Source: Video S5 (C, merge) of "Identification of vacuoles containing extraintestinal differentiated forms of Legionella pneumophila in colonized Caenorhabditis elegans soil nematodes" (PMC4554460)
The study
The authors feed the bacterium Legionella pneumophila to Caenorhabditis elegans nematodes and use live DIC imaging, fluorescence and electron microscopy to examine where the bacteria are in the animal and what form they take.

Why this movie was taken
To test the identity of bacteria-like forms seen by DIC. A live, levamisole-anaesthetised glo-3(kx94) nematode, a mutant with reduced gut autofluorescence, was fed Lp02 PmagA::gfp. In this strain chromosomal gfpmut3 replaces magA, whose promoter is upregulated late in the bacterium's intracellular developmental cycle. Grey is DIC; green is GFP, possibly with some remaining autofluorescence. Single merged panel; the caption places the field in gonadal tissue. The video caption says 8 days after infection, but the figure using its stills says 6. Frame interval not stated. Scale bar 2 µm according to the video caption.

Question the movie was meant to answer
Is there green signal in this tissue, where is it relative to the structures seen by DIC, and how do the labelled and unlabelled objects look and behave over time?

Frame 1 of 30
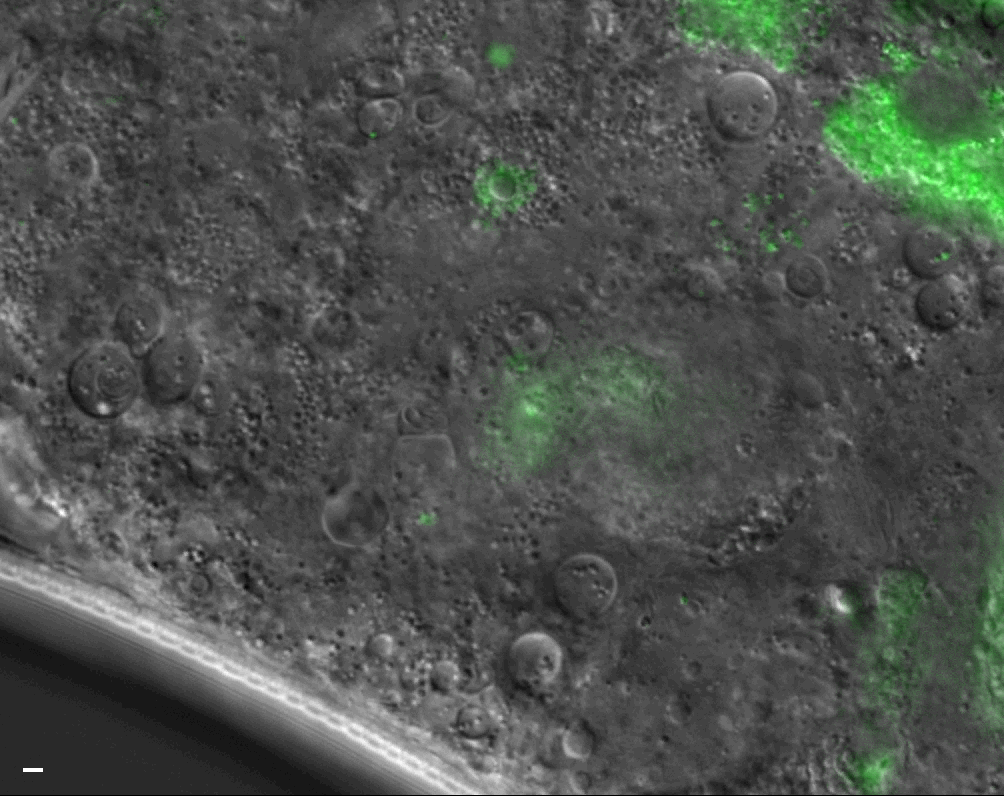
Two organisms share this field: a living, anaesthetised *C. elegans*, its cuticle running along one edge, and the *Legionella* it has eaten. A healthy hermaphrodite gonad carries a germline syncytium that matures into a row of large, yolk-filled oocytes wrapped in sheath cells. Here that order is hard to recognise: fine granules, probably yolk or lipid among other material, crowd around scattered round vacuoles about 3-7 µm across, some holding small inclusions or concentric membranes. This suggests degenerating or remodelled tissue, though infection and age cannot be separated here.

The bacterium's *magA* promoter is most active in mature intracellular forms and weaker in other transmissible ones (PMC4273665), so GFP should mark bacteria late in their cycle. Discrete, roughly micrometre-sized signals, compatible with single bacteria or small clumps, lie in a loose cluster, inside one large inclusion-bearing vacuole, at the margin of a smaller vacuole far from it, and as a granular collar around another vesicle. Most vacuoles and granules are unlabelled; they may be host material, or bacteria not expressing *magA*.

A broad, intense signal surrounds a dark, nucleus-like area, and dimmer diffuse patches lie elsewhere. They may be host cytoplasm, perhaps intestine, or dense or out-of-focus GFP. Autofluorescence is possible, although most *glo-3(kx94)* adults keep 20 or fewer autofluorescent gut granules (PMC6268011). Later frames can test whether the small labelled bodies move independently.

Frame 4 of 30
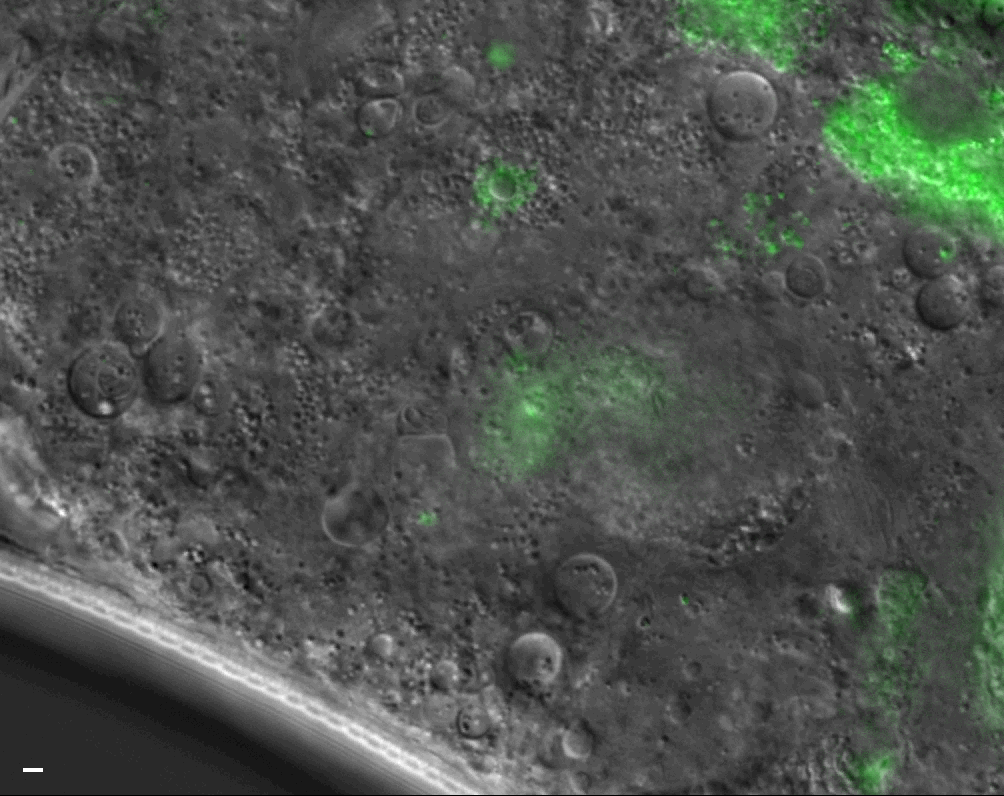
The contents of several vacuoles are moving while their limiting membranes stay in place, so these compartments have a fluid lumen holding loose bodies. In the large vacuole beside the strongly fluorescent tissue, the small unlabelled bodies take up a new arrangement in every frame but never leave. In the labelled vacuole nearby, the GFP-positive body changes from an elongated streak to a compact spot near the rim. At frame 3 a much fainter labelled point shows briefly on the other side of the same lumen, next to a small body, so this vacuole may hold more than one labelled object. The inclusions of its unlabelled neighbour also shift or leave the focal plane.

The paralysed host muscle cannot explain this, because the surrounding tissue holds still. Brownian jostling is probably enough. Transmissible *Legionella* can swim with flagella, but nothing here shows directed travel. Labelled and unlabelled bodies both move, so motion alone cannot identify bacteria.

The collar around the vesicle keeps its layout, as if its puncta were attached or tightly packed. The loose GFP-positive cluster keeps its place but its signal rises by about three quarters in these four frames, while a diffuse patch at the far end of the same flank dims. Such quick, opposite changes fit tissue shifting slightly through focus better than *magA* turning on.

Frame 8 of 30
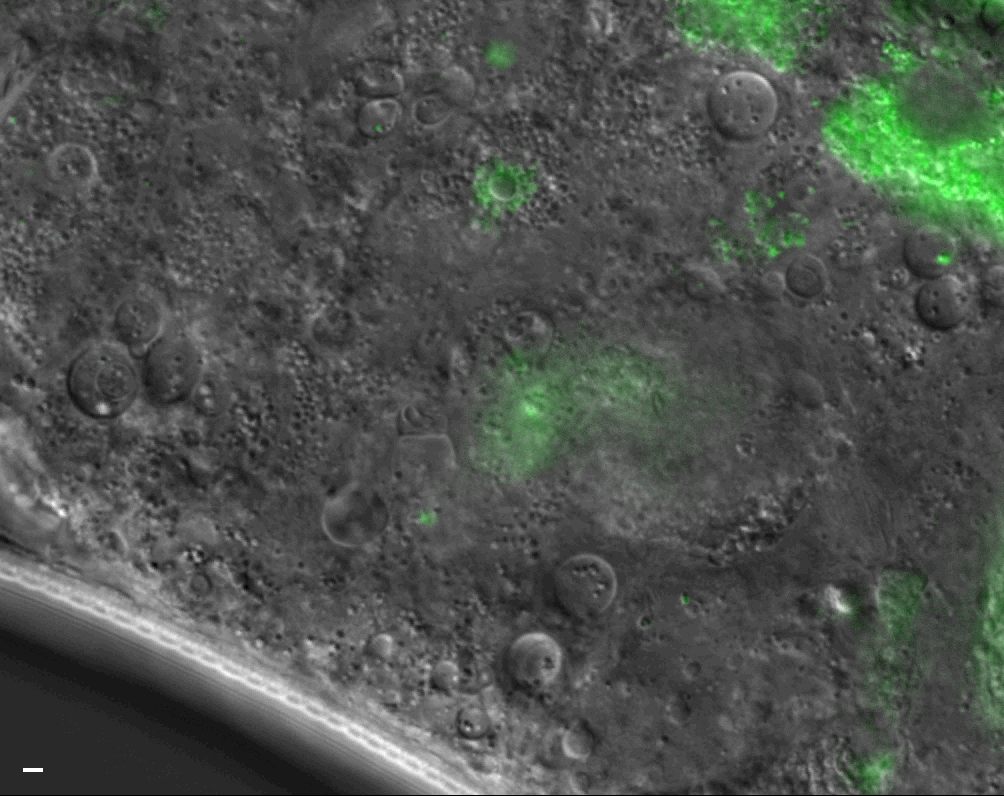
Loose bodies keep jostling inside sealed, fluid-filled vacuoles, and the labelled speck present from the start in a small vacuole far from the fluorescent tissue leaves its resting place. It moves about 1 µm from the margin into the lumen by frame 6, then sideways by frame 8, while the membrane stays still. This fits a free *magA*-expressing bacterium, although size and motion alone cannot exclude a fluorescent host granule. In the vacuole with concentric membranes, a very faint labelled point instead stays almost fixed beside the nested vesicle while other bodies move around it, perhaps because it is attached.

In the larger labelled vacuole, the brighter body alternates between elongated and compact but stays on one side. That reversibility suggests a rod or small clump turning, probably hindered by the membrane. A faint second labelled point shows again across the lumen at frame 7. The unlabelled neighbour shows several more distinct inclusions, most likely drifting into focus, because multiplication would not come and go from frame to frame.

No unlabelled body clearly gains GFP and no vacuole opens. The collar hardly changes. The cluster goes on brightening and its puncta shift a little, so its bodies are less tightly held than the collar's.

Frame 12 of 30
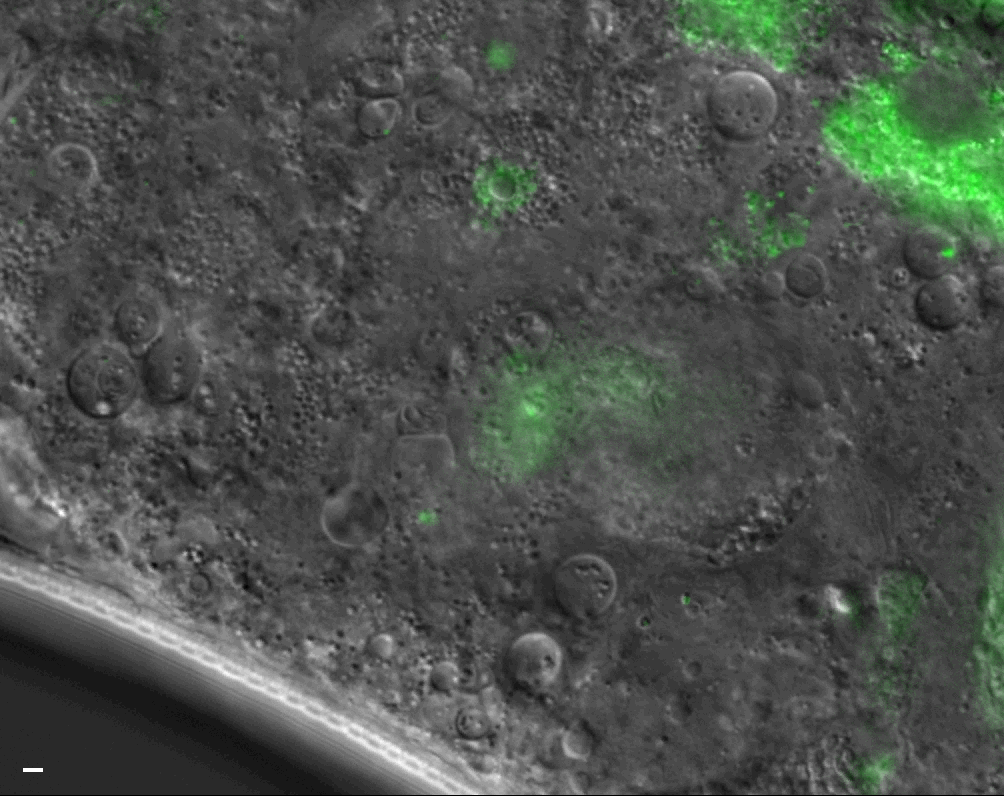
The labelled speck in the small vacuole crosses much of its lumen and comes back, and this reversal favours confined Brownian motion over swimming. It lies on the far side by frame 10, about 2 µm from where it began, and is back at the margin by frame 12, though not at its original place. A speck this free is not tethered.

In the larger labelled vacuole, the body goes from compact to streak-like and back, ending slightly farther along the same side of the membrane. It never crosses the lumen, so it may be loosely tethered, or simply slow because it is larger than its unlabelled neighbours. A dark body sometimes sits just beside the GFP signal. It could be a separate object or the same bacterium, displaced if DIC and GFP were captured in sequence.

Unlabelled bodies still jostle in the vacuole beside the fluorescent tissue, with different ones in focus from frame to frame.

The collar and the strongly fluorescent tissue keep their layout. The cluster still brightens, more slowly, while the far diffuse patch goes on fading, again as if tissue were creeping through focus. No unlabelled body clearly turns on GFP, as expected if promoter activity changes far more slowly than this jostling.

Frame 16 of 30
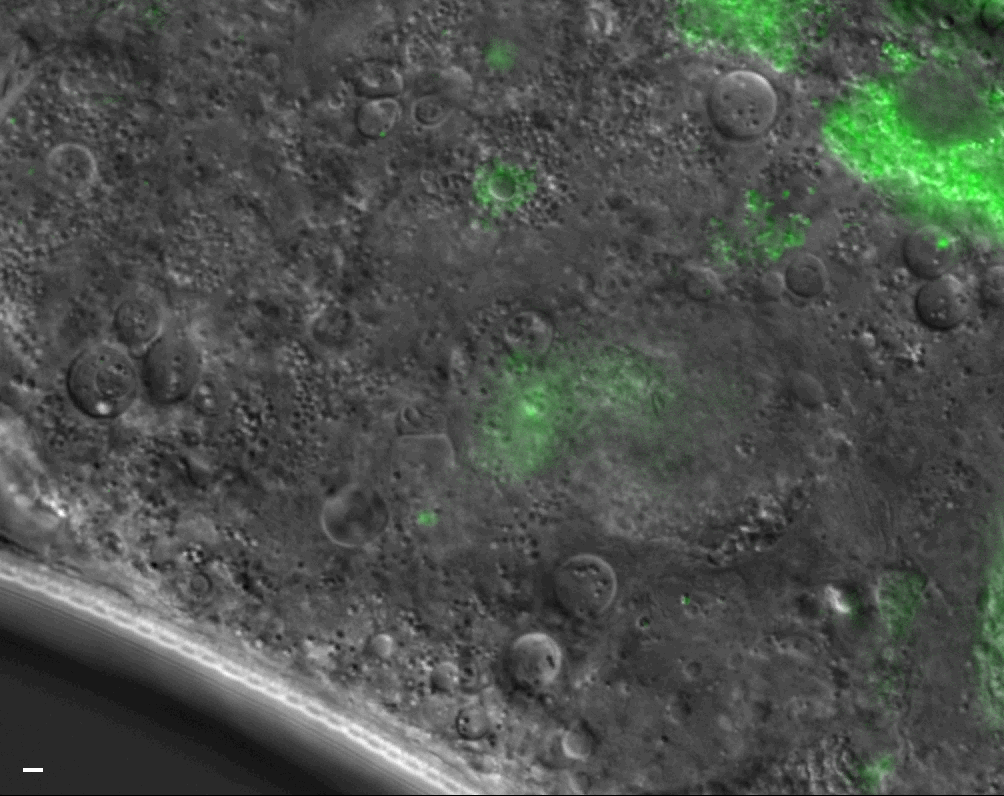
The sealed vacuoles keep their contents loose but confined, and the brightest GFP-positive body now slides along its membrane. In the labelled vacuole beside the strongly fluorescent tissue, this body stays in place at first, then ends as a compact spot about 1 µm away, toward the fluorescent tissue. Its distance from the middle of the vacuole hardly changes, so it follows the rim rather than entering the lumen. That weakens the idea of a fixed tether but suits a body that rolls or slips along the membrane, or is held near it. A second, much fainter labelled point shows across the lumen at frames 14 and 16, so this vacuole probably holds another labelled object that moves freely.

The speck in the small distant vacuole makes only a short excursion along the margin. A faint labelled point also shifts within a small vesicle below the GFP-positive cluster, possibly another compartment with a mobile *magA*-expressing bacterium.

In the neighbouring unlabelled vacuole, the inclusions turn from dark to bright without gaining GFP, probably by moving through focus. The large vacuole's bodies rearrange, with several distinct. The collar holds its layout but begins to dim, while the cluster's rise levels off.

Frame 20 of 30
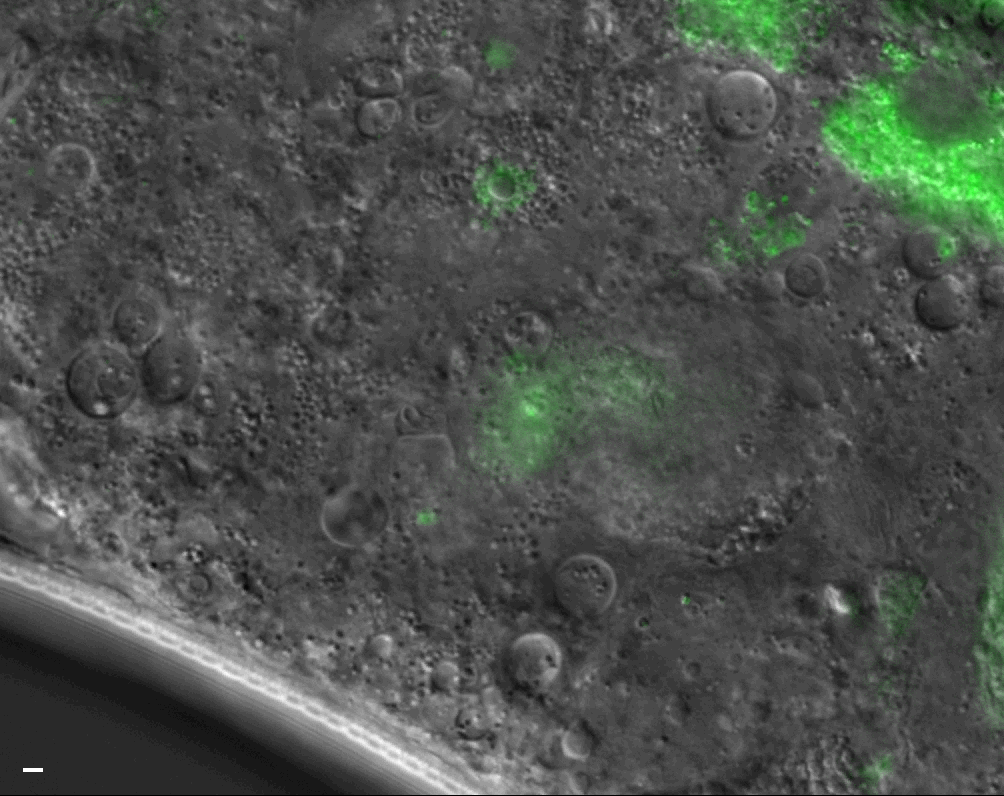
The loose bodies keep diffusing inside intact vacuoles, and the brightest GFP-positive one probably now leaves the focal plane. In the labelled vacuole beside the strongly fluorescent tissue, this body slides back along the rim, then dims and spreads into a ring-like patch about twice as long with a dark centre. Defocus, or a small clump turning, explains this better than *magA* shutting off, because GFP already made should persist and the patch looks different from one frame to the next. Its return also makes the earlier slide along the membrane look like random wandering.

The speck in the small distant vacuole dims at frame 17 as it moves across the lumen, is almost gone at 18, and is only a trace by 20. The faint point in the vesicle below the cluster shifts about 2 µm within its boundary before fading from view, which modestly supports another mobile labelled body. Both losses fit movement in depth.

The large vacuole's unlabelled bodies end up mostly near its lower and side margins, still without clear GFP. The collar's puncta keep their layout while fading slowly. The cluster keeps its outline, but its bodies shift enough to blur into broader patches.

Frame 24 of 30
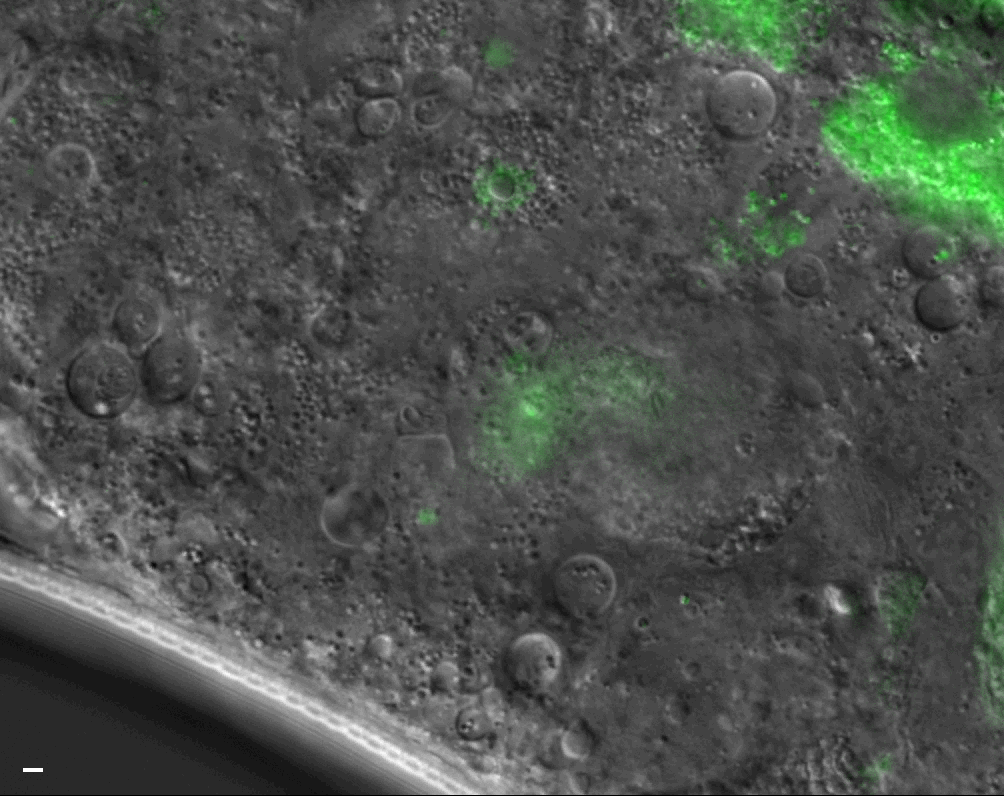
The brightest GFP-positive body returns to focus inside its sealed vacuole, which supports the earlier reading that it had turned or moved in depth rather than lost *magA*-driven GFP. Beside the strongly fluorescent tissue, its ring-like patch condenses at once into a bright compact spot, then lengthens and becomes dimmer and more uneven by the end. A rod or small clump tumbling near the membrane would do this; new GFP synthesis would not be expected to rise and fall so reversibly.

The speck in the small distant vacuole also reappears for one frame, 21, broad and dim near the margin, then is lost again. So it had probably drifted out of focus without leaving the vacuole. The faint point in the vesicle below the GFP-positive cluster reappears intermittently too.

The large vacuole's unlabelled bodies gather low and become fewer in focus from frame 23, and one ends bright rather than dark. Inclusions in the unlabelled vacuole beside the labelled one become hard to see, yet its boundary stays intact. None clearly gains GFP, so their identity remains open. The collar keeps its layout while dimming to about two thirds of its early brightness, whereas the cluster stays bright, so tissue drift in depth remains likelier than bleaching alone.

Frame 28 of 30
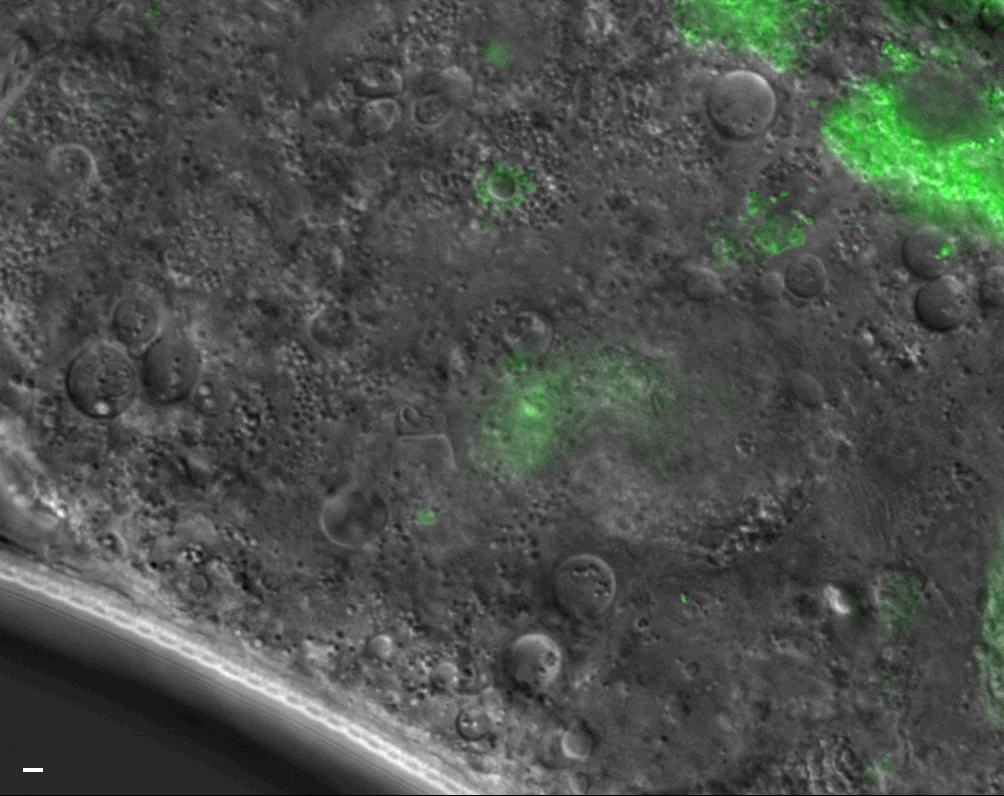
The vacuoles stay sealed while their contents keep tumbling, and the brightest GFP-positive body goes through another cycle of shapes. Beside the strongly fluorescent tissue, it sharpens from a dim, uneven patch into a bright spot near the membrane, stretches into an oblique streak, then becomes compact with a short tail. It stays on its usual side, so a rod or small clump rotating near the rim still fits better than a change in *magA* expression.

In the vesicle below the GFP-positive cluster, the faint labelled point fades and reappears nearer the margin, modestly supporting a free body there. Bright inclusions also return in the unlabelled vacuole beside the labelled one, so their earlier disappearance was probably movement through focus. The speck in the small distant vacuole does not return.

The large vacuole now shows only a few distinct bodies, and near frame 27 almost none, although its outline is intact; most have probably left the focal plane. Bodies in two vacuoles toward the cuticle rearrange without gaining GFP. They could be host material or bacteria not expressing *magA*; their motion cannot decide. The collar's puncta stay in place but have faded to little more than half their early brightness, while the cluster fades only slightly.

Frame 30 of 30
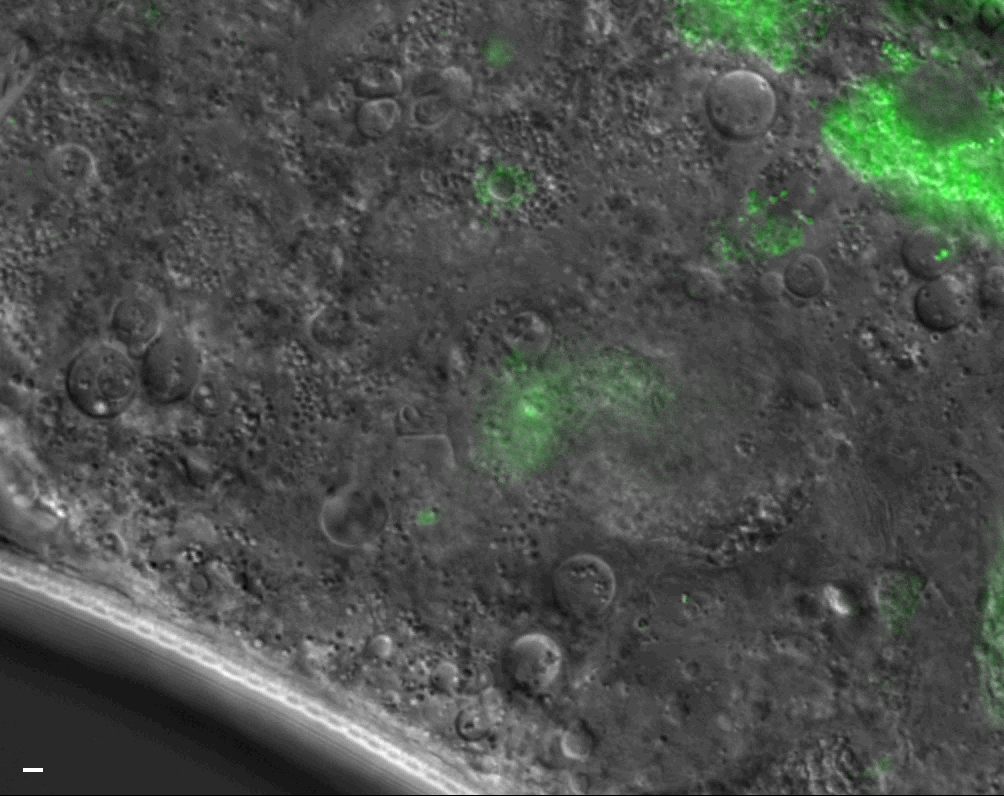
The sealed vacuoles end the movie much as they began, with their contents still tumbling inside intact membranes, though fewer bodies remain in focus in the large one. In the labelled vacuole beside the strongly fluorescent tissue, the GFP-positive body extends from a compact spot into an uneven streak, then shows two unequal bright lobes lying obliquely on its usual side. It had a similar large and small lobe in frame 1, so this is a recurring view of the same object, not a new division. Two attached bacteria or a small clump would look like this, as could a single rotating rod. The faint point below the GFP-positive cluster remains near its vesicle's margin.

Unlabelled bodies rearrange in the large vacuole, and inclusions become distinct in a vesicle far from the fluorescent tissue, probably by entering focus. None clearly gains GFP. The collar keeps its layout but ends at about half its earlier brightness; the cluster keeps its place, with puncta rearranged and much brighter than at the start.

Overall, the signal is compatible with *magA*-expressing *Legionella* both loose in vacuoles and held more tightly in surrounding cytoplasm. Motion and fluorescence alone cannot exclude autofluorescent host granules, nor settle what the unlabelled bodies are.

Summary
*Legionella* fed to this paralysed *glo-3* worm would carry GFP if they switched on *magA*, a late, transmissible-stage promoter. The field, described as gonad, lacks recognisable oocyte order; granules crowd around round vacuoles about 3-7 µm across. The frame interval is unknown, so times are frame numbers.

From frame 1 to 30 most vacuole membranes hold still while their contents jostle, as expected for Brownian motion in a fluid lumen. One GFP-positive body beside the strongly fluorescent tissue alternates between streak and spot, slides about 1 µm along the membrane at frame 16 and back, blurs near frame 20, refocuses at 21, and recurrently shows two lobes (frames 1, 30). A much fainter labelled point appears across the same lumen in a few frames (3, 7, 14, 16). A speck in a small vacuole is present from frame 1, crosses the lumen by 10, returns to the margin by 12, fades at 17-18, reappears only at 21 and is then lost, probably in depth. Over frames 1-17 its mean squared displacement grows almost linearly over the first few frames and then levels off near 2 µm², with no memory between steps, as for a confined random walk. A collar of puncta around one vesicle stays put but fades. The loose cluster stays in place while its puncta rearrange and its signal roughly triples by frame 20. No vacuole visibly opens, and no division is seen.

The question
Partly. The field does contain GFP-channel signal: discrete bodies inside vacuoles (frames 1, 8, 16, 24, 30), a collar around a vesicle and a granular cluster (all frames), plus broad diffuse areas. Labelled bodies in vacuoles turn and wander within the membrane; those in the cluster shift a little, and those in the collar hardly move. Most DIC-visible bodies, including those in the large vacuoles, are unlabelled yet jostle similarly, and none clearly gains GFP. This is compatible with *magA*-expressing *Legionella* in the tissue. It does not prove identity, because there is no GFP-free or uninfected *glo-3* control here. The uninfected comparison movie shows an orderly gonad with oocytes, but in a young wild-type adult without fluorescence, so age and genotype differ. Residual autofluorescence remains possible, although *glo-3(kx94)* adults usually keep few autofluorescent gut granules (PMC6268011). Nor does the movie establish the tissue or identify the unlabelled bodies.

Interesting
1. Labelled puncta ring one vesicle whose lumen is far dimmer (frames 1-30). Bacteria or host granules may dock on its membrane, or sit in a thin compartment around it. The arrangement is clear; its meaning is a guess. Optical sections with a membrane dye and anti-*Legionella* staining, or correlative electron microscopy, would test it.

2. Labelled and unlabelled bodies occupy separate but similar, adjacent vacuoles (frames 8, 16), and the labelled vacuole also holds bodies with little or no signal. Vacuoles might hold bacteria at different stages, or the unlabelled bodies might be host debris. Confidence is low. A constitutive second fluorophore in the *magA* reporter strain, with uninfected *glo-3* controls, would separate these.

3. Signals change in opposite directions across the tissue. A diffuse patch far from the brightest tissue, on the same flank, loses about nine tenths of its above-background signal from frame 1 to 30, and the collar about half after frame 8. Meanwhile the cluster triples by frame 20 and the brightest area rises by about 15% early on. Bleaching alone cannot brighten the cluster, and *magA* induction cannot explain the losses. Slow drift of the tissue in depth is likeliest, perhaps with some bleaching; late loss of in-focus bodies from the large vacuole fits that. The changes are certain, their cause is not. Spectral imaging, bleaching curves and z-stacks would help.

